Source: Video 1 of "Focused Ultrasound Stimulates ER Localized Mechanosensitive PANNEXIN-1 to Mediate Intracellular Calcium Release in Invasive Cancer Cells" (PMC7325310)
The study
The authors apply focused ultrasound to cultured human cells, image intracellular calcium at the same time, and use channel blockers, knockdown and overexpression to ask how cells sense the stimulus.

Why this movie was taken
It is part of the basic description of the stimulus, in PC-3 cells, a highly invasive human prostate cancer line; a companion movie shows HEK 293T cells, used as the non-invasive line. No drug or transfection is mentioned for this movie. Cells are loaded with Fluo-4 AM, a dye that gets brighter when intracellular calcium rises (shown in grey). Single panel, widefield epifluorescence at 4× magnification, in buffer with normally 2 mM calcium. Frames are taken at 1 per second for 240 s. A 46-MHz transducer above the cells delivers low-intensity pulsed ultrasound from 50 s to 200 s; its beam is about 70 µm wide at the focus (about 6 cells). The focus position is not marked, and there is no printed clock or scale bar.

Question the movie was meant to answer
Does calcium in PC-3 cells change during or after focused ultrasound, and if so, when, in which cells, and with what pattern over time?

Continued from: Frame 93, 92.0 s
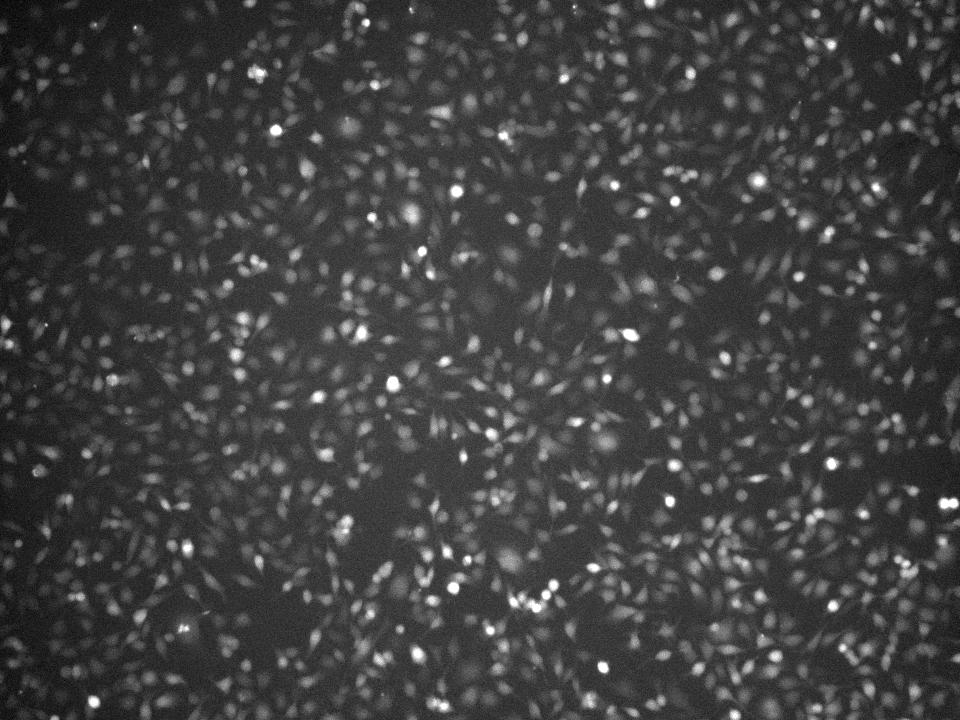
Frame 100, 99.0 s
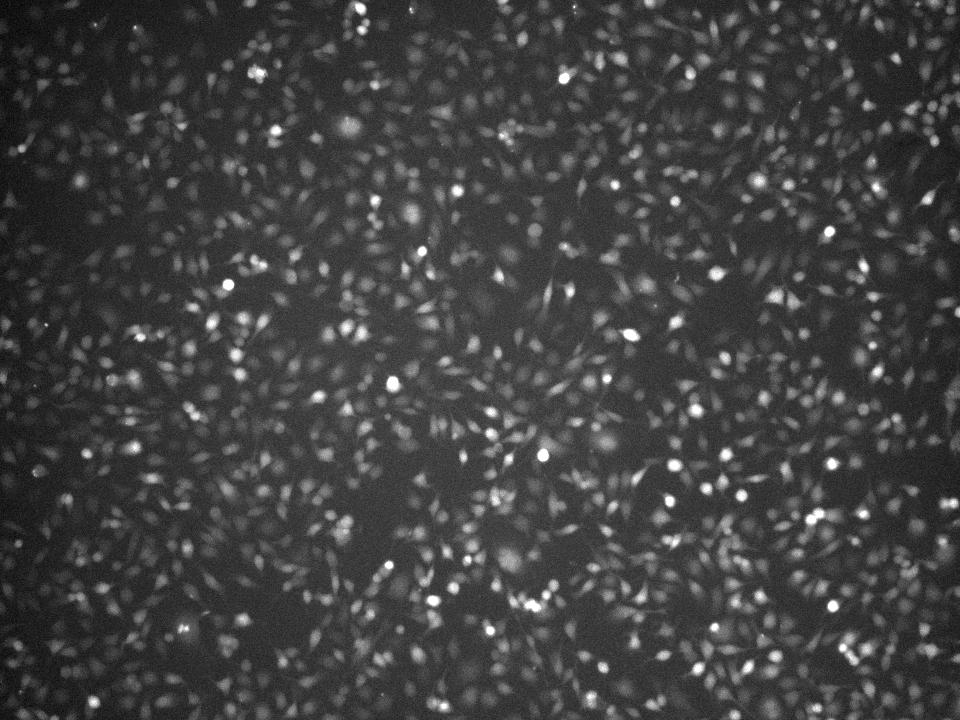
PC-3 cells have settled into repeated spiking nearly 50 s into ultrasound: most strong Fluo-4 rises now, roughly four in five, are second spikes about 30–35 s after a cell's first, and average brightness holds steady. The pulses therefore keep the cells cycling between release and clearance, as expected of IP3-driven oscillation. In a β-cell line, 45-MHz ultrasound evokes slow periodic oscillations that depend on P2Y receptors, store release and store refilling [PMC7290496]; whether PC-3 cells use the same route is not shown here.

Just below the gap right of centre, three nearby cells brighten almost together at 98–99 s. Two of them also fired together at about 65 s and have simply completed their next cycle in step; the third is firing for the first time. A shared rhythm from a common start explains the pair without any relay between them now. A rounded cell below the central cluster also makes its first strong rise, between 96 and 98 s, so a few cells still have very long delays.

Meanwhile, two touching cells at the right edge dim after 97 s. Both first fired by about 65 s and only partly recovered before this latest rise, so pumps lower calcium in them without fully resetting it.

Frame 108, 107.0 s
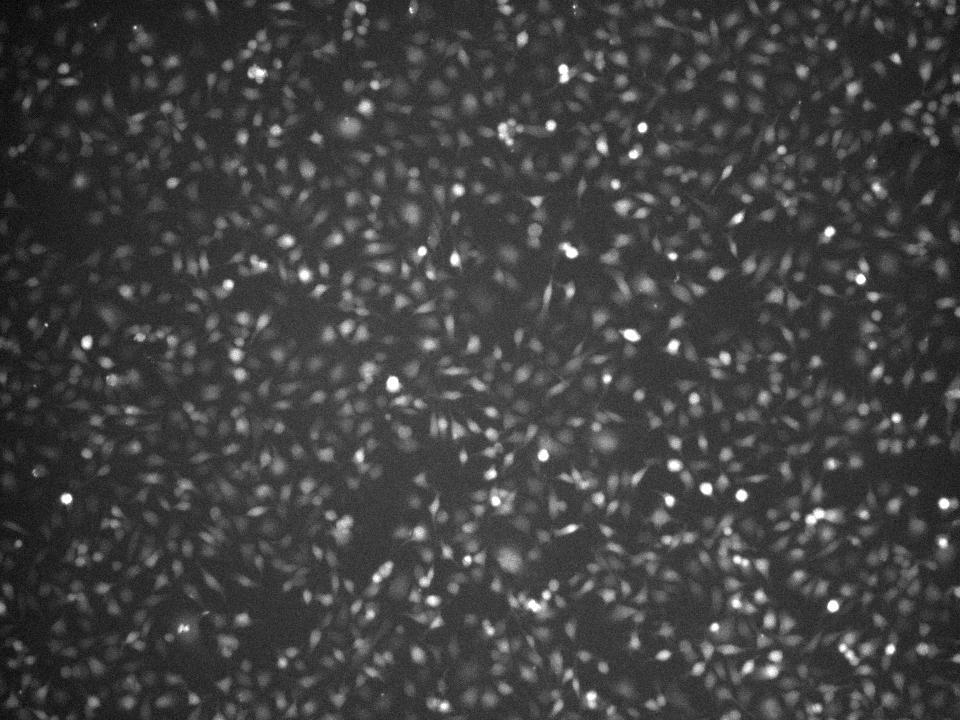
PC-3 cells keep oscillating out of step, and almost every strong rise is now a repeat: well over nine in ten come from cells that fired earlier. A triangular cell at the upper edge of the central gap, which first fired around 66 s, rises again from dim, peaks near 103 s and is fading by 107 s; its spike stays above half height for about 9 s. Other cells hold calcium for 20 s or more, so release and clearance differ widely between cells.

The gap between first and second spikes is here often 37–41 s, as in a cell near the left edge and one at upper left of centre, against about 30 s for cells that repeated earlier. Each cell thus seems to have its own period, perhaps set by how much IP3 it makes or how fast its ER refills.

That changes how local order should be read. Cells above and right of centre brighten within a few seconds of one another at 103–107 s, which would suit ATP passing between them, but neighbours that started together about 40 s earlier would also return close together. Isolated cells elsewhere fire in the same seconds, and there is no second synchronized wave; average Fluo-4 barely changes.

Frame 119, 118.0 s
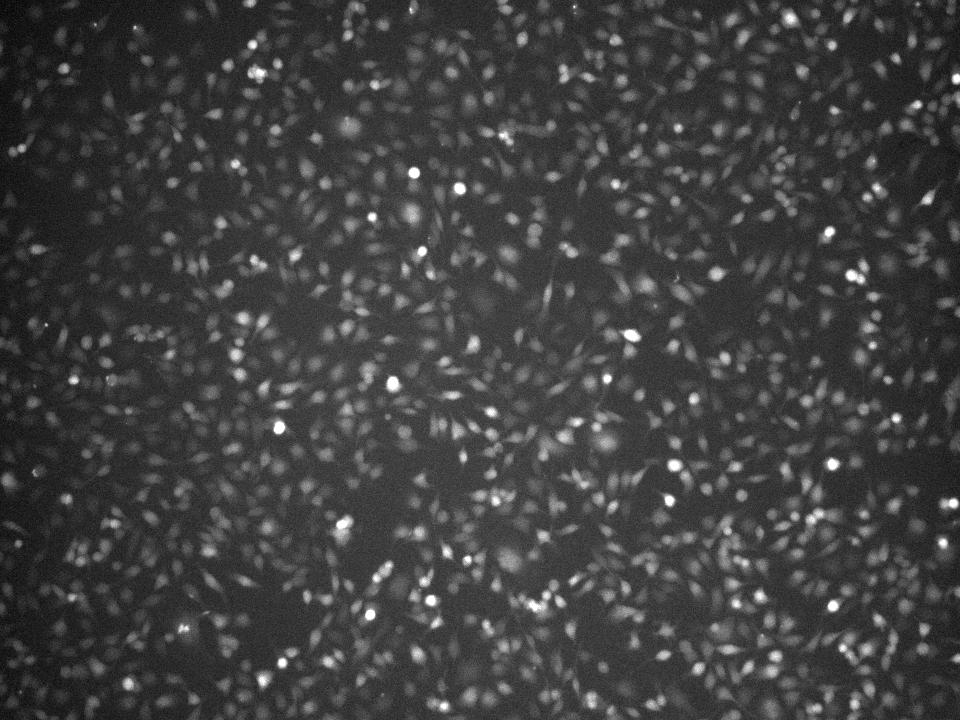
PC-3 cells clear slightly more calcium than they release over this interval, and average Fluo-4 slips by about 6%, more than a minute into ultrasound. It fades in the touching pair by the upper central gap between 112 and 116 s and in several cells at lower right. Since the pulses are unchanged, the dip may reflect partly emptied ER stores or desensitised channels or receptors, or simply that many cells are between spikes.

The strong rises are nearly all repeats, and cells now differ in how many cycles they have completed. A rounded cell left of centre, bright by 116 s, is on its second spike after one at about 72 s. Of two cells above and left of centre that jump between 116 and 118 s, one is on its third spike, at intervals of about 25 s, and the other on its second, some 50 s after its first. Their coincidence is therefore probably chance between unequal rhythms, not a relay or a shared late trigger.

A neighbour that had been bright for some 9 s stays bright, whereas a cell at upper left that lit by 109 s has dimmed by 118 s, so response duration still varies from cell to cell. A few cells toward the lower left fire strongly for the first time only now.

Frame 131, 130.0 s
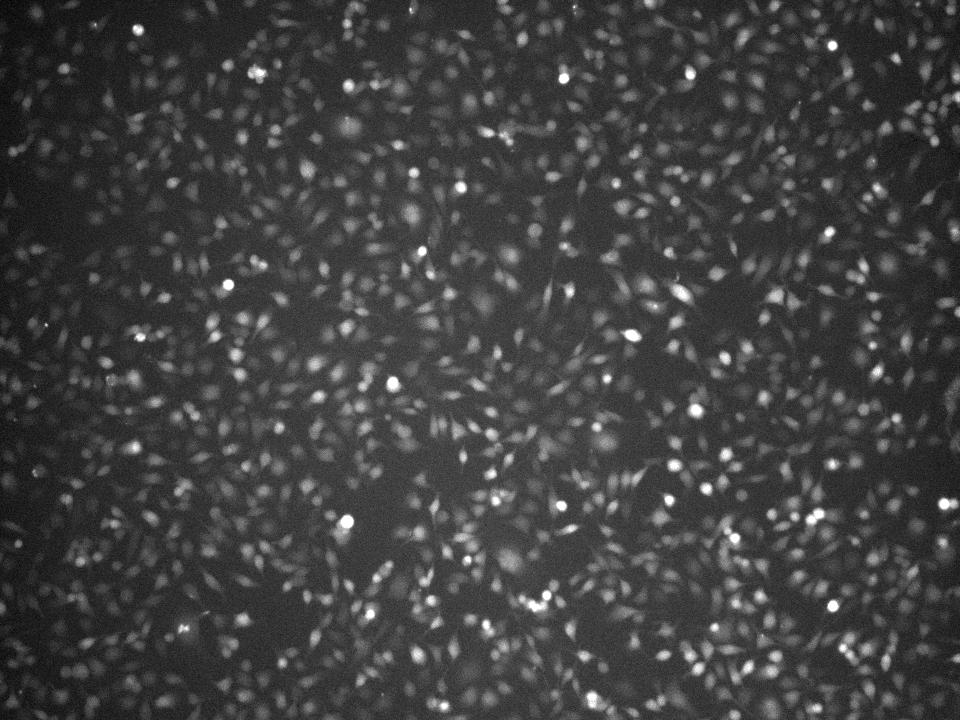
PC-3 cells go on oscillating at a steady rate after 80 s of ultrasound: average Fluo-4 recovers slightly from its dip, so the decline I noted around 118 s has not become a shutdown. More than nine in ten of the strong rises are repeats. A rounded cell left of centre bright by 124–126 s, one near the upper edge at 128 s and one right of centre that jumps between 128 and 130 s are all on their third spike, after peaks near 65 s and 95–98 s. Their even spacing of roughly 30 s points to an internal cycle of ER release and refilling kept going by a lasting stimulus. A cell near the upper edge toward the left fires strongly for the first time, so a few long delays persist.

Near the centre, small neighbours brighten at 120–122 s, then a broad cell peaks at about 122–124 s and fades by 130 s. Local ATP relay could explain this, but so could unequal rhythms or release rates. An elongated cell beside the gap right of centre climbs over several seconds, suggesting slower entry or less regenerative release.

Pumps are still restoring low calcium: a rounded cell above and right of centre lights up by 120 s and dims by 130 s, while another left of centre fades after 124 s.

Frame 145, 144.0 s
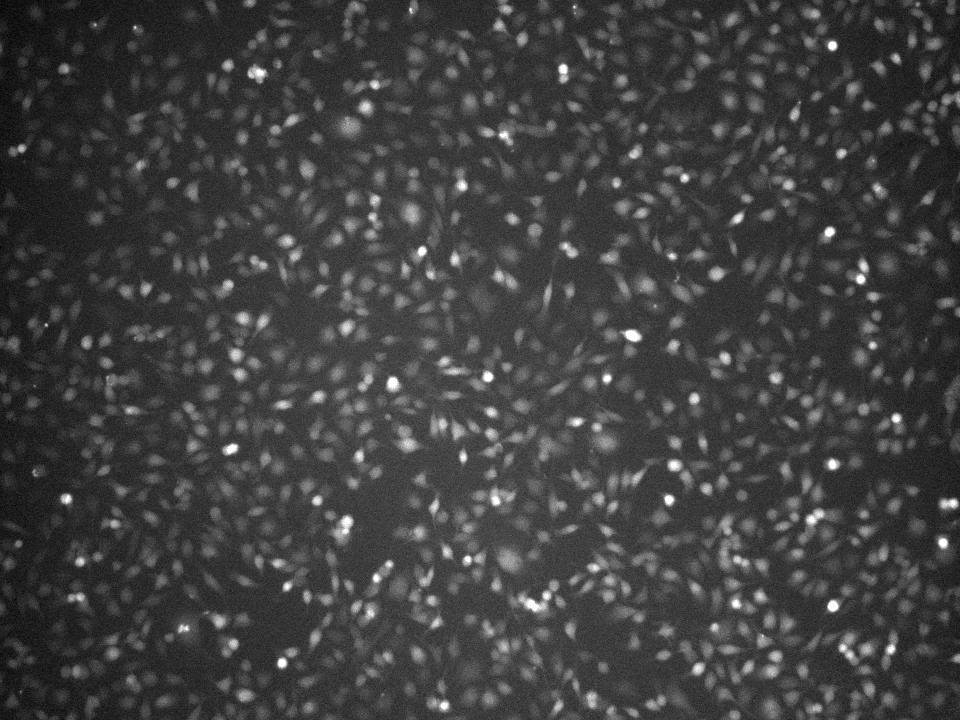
PC-3 cells keep oscillating about 90 s into ultrasound, with average Fluo-4 drifting down by about 6% since 130 s. Nearly all strong rises are again repeats. Left of centre, the cell touching the saturated one shines strongly by 132 s and is nearly dim by 142 s; it had fired once before, at about 70 s, so its cycle is slow, more than 60 s. Just below, a broader cell peaks at about 135–137 s, and a rounded neighbour is very bright from 139 s onward. Unequal durations and periods still suggest cell-specific release and pump capacity.

The very bright cell at the margin of the lower central gap fades over 137–144 s. It had been bright around 78 s and recovered in between, so this is the end of a second long transient, cleared by pumps, and dye loss is an unlikely explanation. The elongated cell beside the right-hand gap, which rose slowly, has also recovered.

In two touching cells above left of centre, the lower leads slightly by 139 s, the upper is brighter by 142 s, and both then dim. ATP relay could explain this pair, but cells firing at the left, lower-left and right margins again show no common front.

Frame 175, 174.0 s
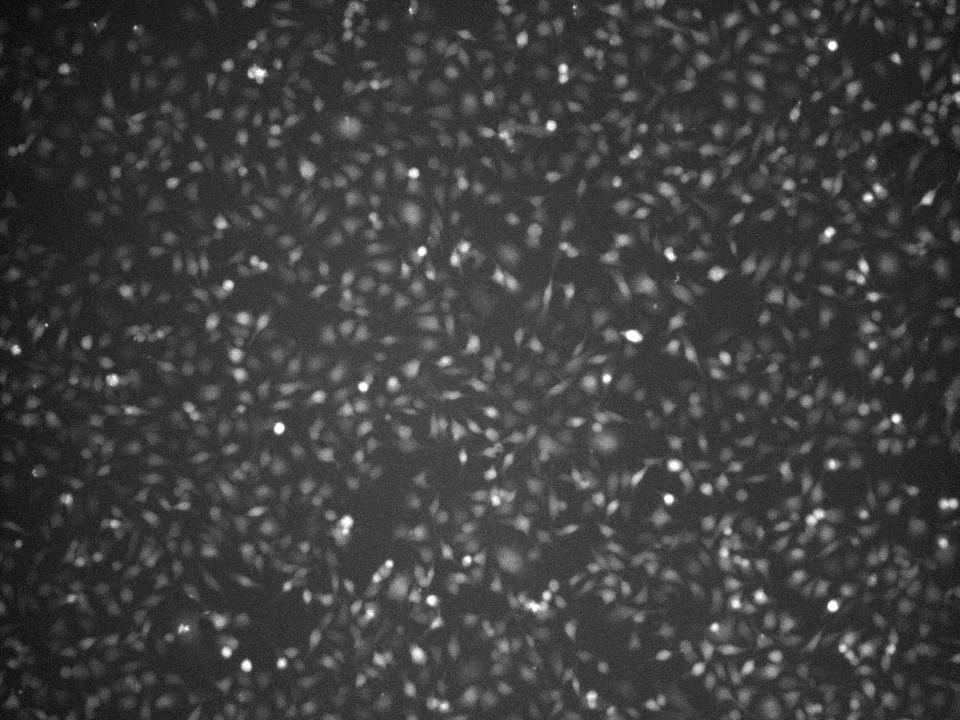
PC-3 cells continue to spike late in the stimulus, but with slowly shrinking output: average Fluo-4 falls by about a tenth between 144 and 174 s and fewer cells are very bright, while about half of all cells remain above their resting level. Every strong rise here is a repeat. The spikes have on the whole become smaller than each cell's first, which probably reflects partly refilled ER stores or desensitised receptors and channels. It does not reflect general exhaustion, because some cells still reach full brightness.

Left of centre, one cell flares near 158 s and has largely faded by 164 s; it is on its third spike, after 66 and 106 s. Another is very bright by 164 s and stays so through 174 s, also on its third, with spikes that last twice as long. Each cell thus tends to keep its own spike shape, which points to stable differences in pumps or release channels.

A very bright rounded cell left of centre, up since about 64 s, dims only gradually over about 20 s, so one cell can hold calcium high for well over a minute and still recover. Its small neighbour, bright by 169 s, is on its own third spike, after 70 and 134 s, so its rhythm and not a relay from that cell explains it.

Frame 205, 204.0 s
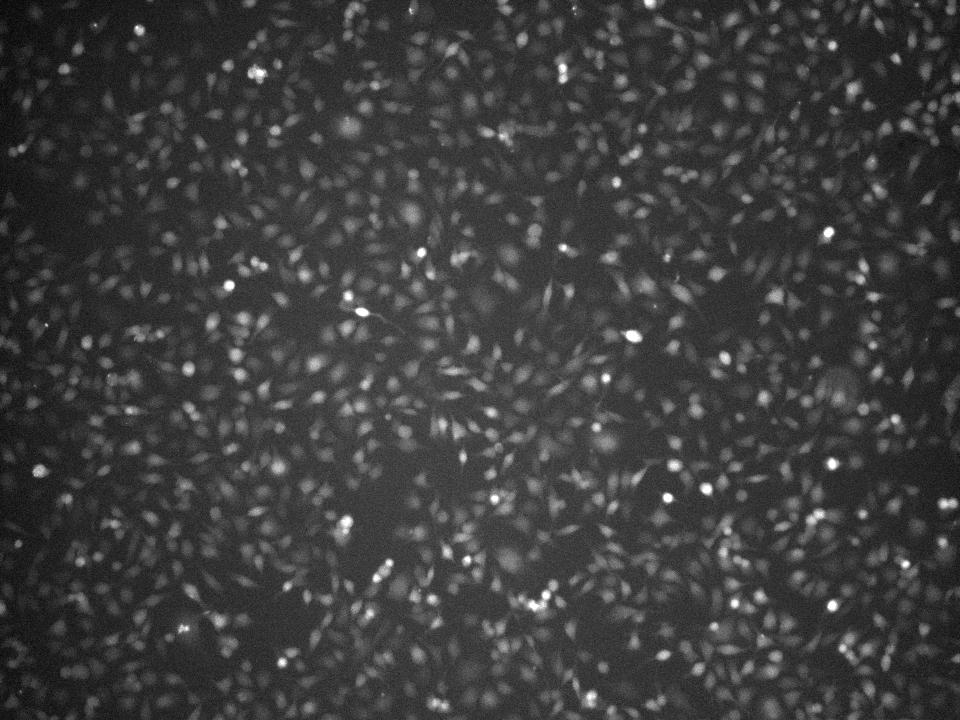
PC-3 cells are still oscillating when stimulation ends: at 200 s nearly half of them stand above rest, and average Fluo-4 is about half its 75 s peak. In the first 4 s after ultrasound stops there is neither a synchronized off-response nor a sudden collapse. Of the two very bright cells left of centre, one is dim by 179 s and the other by about 184–189 s, as pumps outlast waning release or entry.

Spikes up to 200 s are again almost all repeats. A cell above and right of centre peaks at about 182 s and dims by 189 s, its fourth spike, about 35–40 s after each of the earlier ones. The saturated cell just left of the right-hand gap is not a responder: it is the cell that was bright near the centre from the start and was carried there after 50 s, so it says nothing about the stimulus. Left of centre, a spindle cell lights up by 194 s, so strongly that its long process shows, and remains bright at 204 s. The rounded neighbour touching it brightens after 199 s. Local messenger relay is possible, but the lag of at least 5 s also fits independent rhythms.

Bright cells at 204 s may simply be finishing spikes begun earlier, so whether firing needs continued ultrasound remains open.

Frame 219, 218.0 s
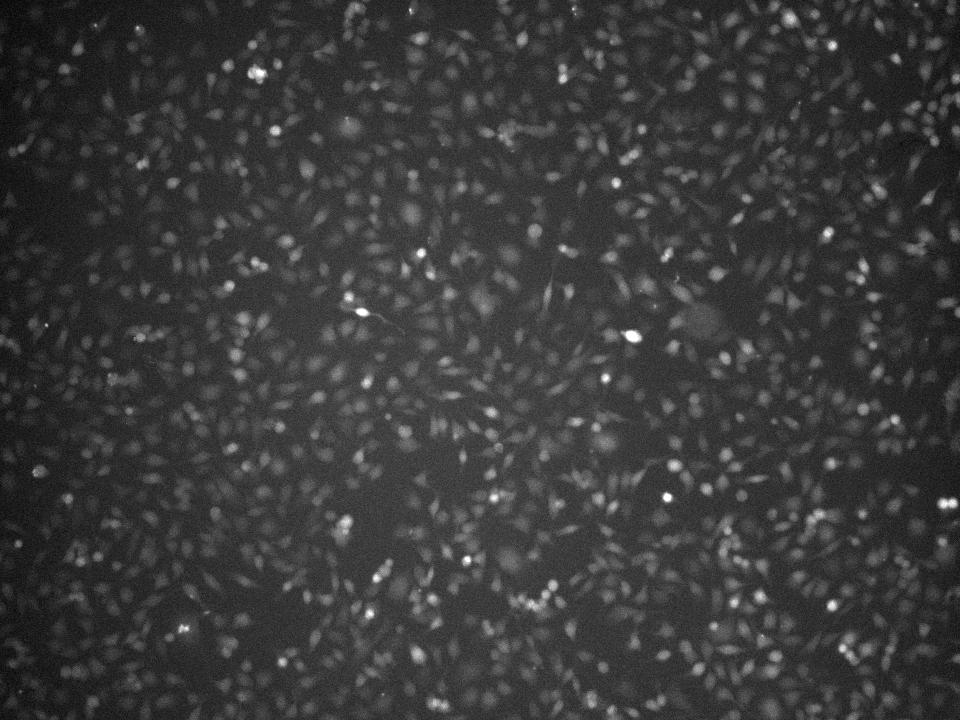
PC-3 cells lose their sustained response once ultrasound has stopped. Average Fluo-4, which had drifted down only slowly through the last 50 s of pulses, now falls about ten times faster and is close to half its 200 s level by 218 s, as the number of cells above rest drops from about 500 to about 260. New upstrokes become rare: about 70–110 began in each 10 s late in the stimulus, but only about 14 in the 10 s after it ended and fewer since. The oscillations thus depend on continuing stimulation or on a messenger that soon decays, and pumps clear the spikes already under way. The spindle cell left of centre stays bright, so some calcium elevations outlast the pulses.

A few cells still fire. One left of centre brightens from 206 s and is fading by 216 s, its fourth spike, and an elongated cell above and right of centre lights up by 211 s and is fading by 216–218 s. These late spikes, in cells that had already been cycling, probably reflect lingering IP3 or extracellular ATP, and are too many to be the rare spontaneous activity of the baseline.

An out-of-focus body, probably floating, drifts leftward over the right-hand cells, so the buffer apparently still moves; brightening beneath it cannot be read as calcium.

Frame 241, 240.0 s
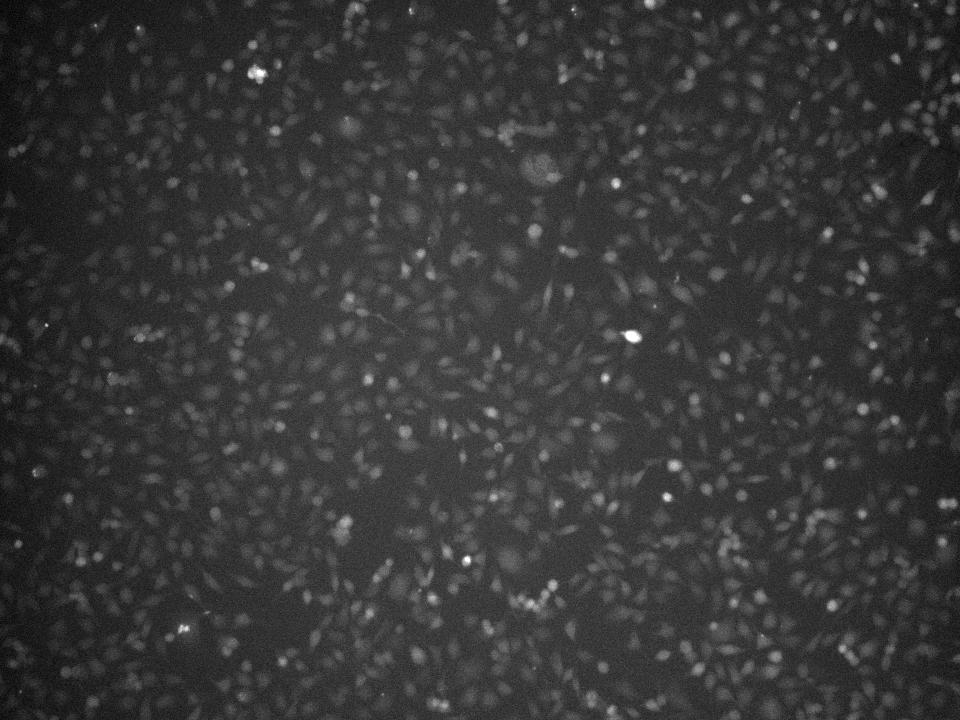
PC-3 cells finish clearing calcium over the last 22 s, and the population returns close to rest, with almost no new spike beginning after about 220 s. Pumps restore low calcium fairly fast: the spindle cell left of centre, bright since about 194 s, fades from 218 s to near baseline by 229 s, leaving its process visible, so the cell survived a transient of some 30 s. The touching pair at the right edge and a rounded cell above that spindle cell also dim. The typical cell ends at the brightness it had just before the response, so bleaching or dye loss contributes little and the earlier decline is a real fall in calcium.

The cell still saturated just left of the right-hand gap is the one that was bright near the centre before the pulses and was displaced after 50 s. Its unbroken brightness reports heavy dye loading or damage that preceded ultrasound, not sustained entry caused by it.

The floating body keeps drifting toward the upper left without cells firing in its wake. Slow residual flow therefore seems insufficient to trigger them, though stronger ultrasound-driven flow could still do so. Overall, firing depended on the stimulus: it began seconds after the pulses started, recurred while they lasted and died away within about half a minute of their end.

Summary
PC-3 cells keep cytosolic calcium low with pumps, so a brief opening of plasma-membrane or ER channels raises Fluo-4 within seconds. The population stayed quiet until ultrasound began at 50 s, apart from one clear spontaneous riser among about 1,100 cells. A few cells brightened by 55 s, a couple of dozen were strongly bright by 60 s and about 150 by 64 s, with roughly 60–70 cells joining each second up to about 69 s. Average Fluo-4 peaked near 75 s, when about two thirds of the cells were raised at once, and fell to about two thirds of that peak by 90 s. From then on the response was carried by repeated spiking: half to nearly three quarters of the cells, depending on how strictly spikes are counted, fired two or more times, typically 35 s apart, each cell at its own fairly regular period. The average drifted down slowly until 200 s, then fell by half within 20 s as new spikes almost stopped, and was near rest by 240 s. Repetition fits cycles of ER release and refilling driven by IP3. ATP relay, flow stress or both probably carried the stimulus beyond the beam; this movie alone does not separate these, or store release from entry.

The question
Calcium in PC-3 cells clearly rises during focused ultrasound. "When" is answered well: onset after about 5–10 s, a peak at 25 s, a spiking plateau for as long as the pulses last, and decay within about half a minute of their end, with a few late spikes and no off-response. "Which cells" is answered better than it first seems: nearly all cells respond at least weakly, far beyond a six-cell beam. Cells near the middle tend to lead and the lower-left corner lags by about 10 s, but the trend is loose, distant cells also fire early, and the focus is unmarked. The pattern is a loosely ordered spread followed by unsynchronised oscillations. The companion HEK 293T movie, with the same pulses, shows almost no responding cells, so light or the pulses alone do not create the signal; there is still no sham-treated PC-3 dish.

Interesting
The oscillations are the strongest pattern here. Most cells that looked like late recruits after 95 s were firing again. I am confident of the repeats, less so of their cause. Earlier work reports single, double and oscillating responses in ultrasound-stimulated PC-3 cells and their block by 2-APB, which acts on IP3 receptors and TRP channels [PMC5545605], and in a β-cell line 45-MHz ultrasound drives slow oscillations through P2Y receptors and store release [PMC7290496]. In this paper's companion PC-3 movies, far fewer cells respond after Xestospongin C than after a scrambled peptide, which supports IP3-receptor release, though dishes and dye loading differ.

Distant, non-touching cells respond within the same seconds. The 10PX1 peptide movie also shows fewer and later responses than the scrambled one, which favours ATP release through pannexin-1; previously PC-3 waves crossed a scraped gap [PMC5545605]. Flow is present too, since loose cells shift at 50 s. Apyrase, P2-receptor block, tracer beads and a marked focus would separate them.

The saturated cell beside the gap right of centre can be followed back to the central bright cell of 0 s, displaced after 50 s. It is therefore no sign of ultrasound-induced damage or sustained entry. A viability dye would show whether it was dying from the start.

